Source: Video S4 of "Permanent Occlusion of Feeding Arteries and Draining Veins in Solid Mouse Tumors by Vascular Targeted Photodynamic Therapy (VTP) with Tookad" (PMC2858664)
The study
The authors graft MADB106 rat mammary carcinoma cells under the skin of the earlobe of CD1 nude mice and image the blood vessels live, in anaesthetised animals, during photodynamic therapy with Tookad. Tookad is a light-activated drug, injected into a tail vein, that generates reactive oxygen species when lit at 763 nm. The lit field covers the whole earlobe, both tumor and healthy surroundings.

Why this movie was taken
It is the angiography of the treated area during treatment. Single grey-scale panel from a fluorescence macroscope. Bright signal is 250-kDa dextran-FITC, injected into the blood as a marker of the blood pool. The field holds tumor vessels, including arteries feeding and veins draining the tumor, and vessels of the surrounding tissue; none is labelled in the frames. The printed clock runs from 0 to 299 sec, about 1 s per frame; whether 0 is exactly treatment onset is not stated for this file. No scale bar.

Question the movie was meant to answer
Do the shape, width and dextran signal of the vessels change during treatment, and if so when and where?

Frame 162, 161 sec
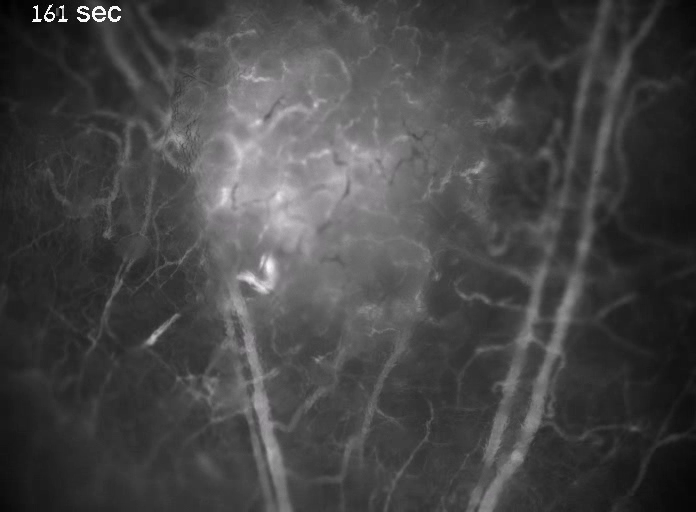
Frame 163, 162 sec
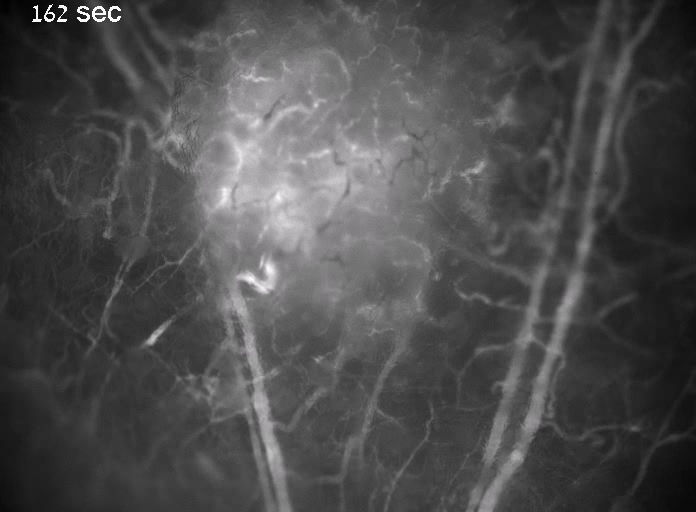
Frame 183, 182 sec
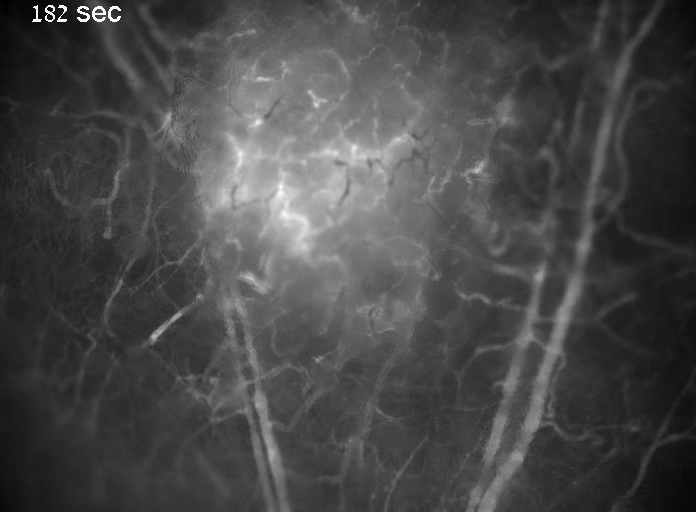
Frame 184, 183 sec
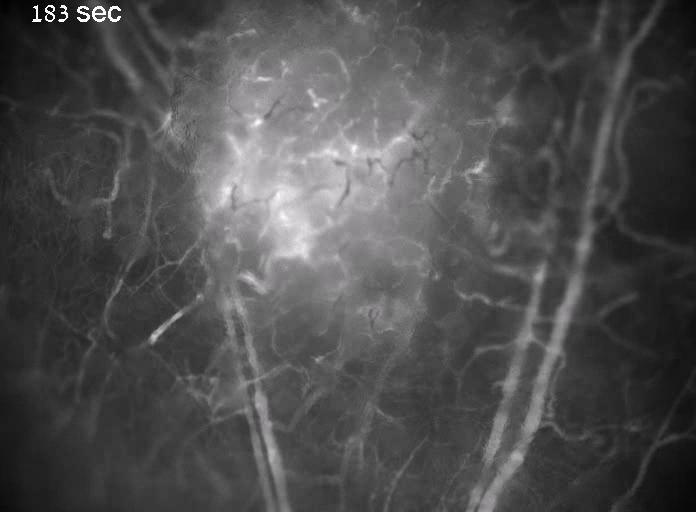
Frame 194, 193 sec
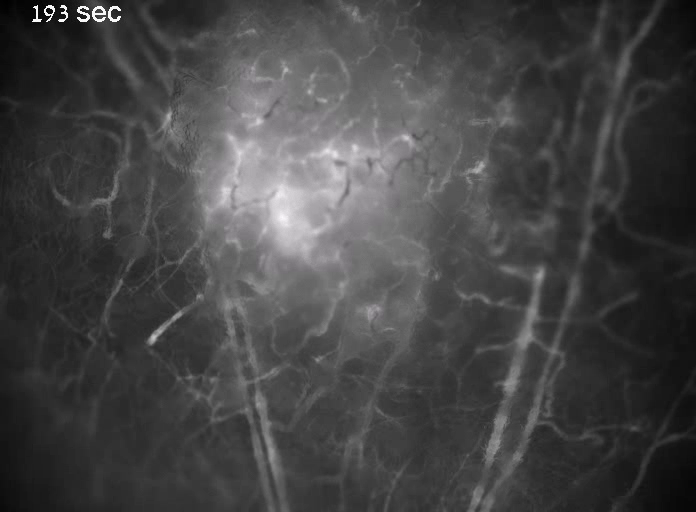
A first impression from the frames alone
A refilled plasma column dissolves into a tissue halo within one second. Seen in frames: at 182 s the kinked vessel is a distinct bright column; at 183 s the column is gone and a broad glow occupies its place, then grows to 193 s while nearby dark columns stay sharp. Inference: an abrupt barrier failure with escape of 250-kDa dextran would explain this, and one second would be remarkably fast for so large a tracer to spread, implying bulk outflow through a breach rather than diffusion. Filling of deeper capillaries, or loss of local contrast as the halo brightens, could look alike. The reflow through a previously packed vessel just before suggests that reperfusion exposed a damaged wall.

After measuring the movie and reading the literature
Bright plasma plug moves on, not bursts
In one tumor vessel of one mouse under light-activated drug treatment, the bright plasma most likely did not burst into the tissue in one second but shifted along the same vessel, against a glow that was already there and that rose over the next ten seconds.

The limits come first. This is one event in one vessel of one film. There is no depth imaging or wall marker, frames are one second apart, and no other film of the paper carries a plasma tracer. A breach can therefore be made unlikely here, not ruled out.

The first reader saw a bright plasma column in a kinked tumor vessel vanish between 182 and 183 s and suggested that dextran burst through the wall. The disappearance is real: after correcting a 7% whole-frame brightening, the lumen falls from 220 to 198, the largest of 299 frame steps, with no movement or refocus.

The halo did not appear in that second. The ring 8-16 px away reads 176.6 before and 176.4 after. A spill confined to 6-16 px would have raised it by 6.4 and been seen; one thinned over 6-30 px would have added about 2, which is within noise. The glow had been building from the first frame and stood at 176 by 171 s.

What brightened was a sharply bounded lower bend of the same vessel. The upper limb lost about 10,800 units, the bend gained about 14,200, the ring changed by -260; a second later the bend dimmed and the near outlet limb brightened. I read this as plasma moved on by incoming, less bright blood. The match is imperfect: the gain exceeds the loss, and the outlet limb had been filling backwards just before, so part of the bend may have filled from that side. Of four sudden lumen losses in the film, none came with a simultaneous ring rise beyond noise, and two with a clear gain in the bend.

The glow then rose about 2 units per second until 196 s and lost 16 units by 244 s. I favour a mixture of leakage and deeper vessels filling; widefield images cannot separate them. Three of four fast rises contain an abrupt tracer movement, but one does not, and a comparable movement at 151-154 was followed by a fall. Leakage in pulses with reflow is therefore only a weak possibility.

The paper already reports gradual marker extravasation and dark shadows in this film, intermittent and reversed flow, and extravasated red cells at 24 h. Its figures do not show this second. Leakage after photodynamic therapy and fluctuating tumor flow are known. The sudden breach is not supported, and little is left as new.

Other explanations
1. Wall breach with bulk outflow in one second (about 7%). For: column vanishes, later glow grows, and a spill thinned over 6-30 px would hide in ring noise. Against: a spill within 6-16 px is excluded; the signal reappears in a known vessel segment and leaves it within a second.

2. Filling of the bend from the outlet side, with the upper column clearing elsewhere (about 25%, inside the 85% for intravascular change). For: backward filling of the outlet limb at f180-183. Against: the bend empties toward the outlet at f185.

3. Gain step, drift, defocus, saturation or splice as the full cause (about 4%). For: gain 1.07. Against: opposite changes in two parts of one vessel after normalising; no shift or blur.

4. Contrast loss with an unchanged lumen (about 4%). Against: lumen drops 22 with a flat ring.

5. For the later rise: leakage alone about 20%, deep filling alone about 10%, mixture about 70%. Not separable in widefield.

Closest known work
Nearest: PMC2858664 (source, opened). Same film; reports gradual dextran extravasation, dark shadows, intermittent and reversed flow. Left as new: only the tracking of one plug in one vessel at 1 s, of a kind the paper already reports.

PMC7019176 (opened): leakage of 2000-kDa dextran and reduced or absent flow after nanobody photodynamic therapy; read at 2 h, other drug, no second-scale dynamics.

PMC2033835 (opened): red-cell flux fluctuates in untreated tumors; authors note plasma flow may persist without red cells under partial occlusion. Minutes scale, no imaging.

PMC2362794 (opened by keyword; hits only in reference list): stasis after verteporfin treatment, from its abstract opening.

PMC2033822 (not opened; abstract opening): more intermittent flow and stasis in central tumor venules under nitric oxide synthase inhibition.

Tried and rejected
Splice, drift, refocus: rejected by registration. Gain step as whole cause: rejected with 5 references. One-second halo: not found at 8-16 or 16-30 px; sensitivity estimated by spreading the lost signal (detectable over 6-16 px, not over 6-30 px). Focal breach outside the vessel: none seen at f184. General rule 'lumen loss means bend gain': fails, 2 of 4 episodes. General rule 'glow burst means reflow': 3 of 4, with a counterexample at f151-154. S2, S3, S5 label cells or platelets, not plasma. S1, S6, S7 not opened: by their captions laser-scatter and MRI maps.

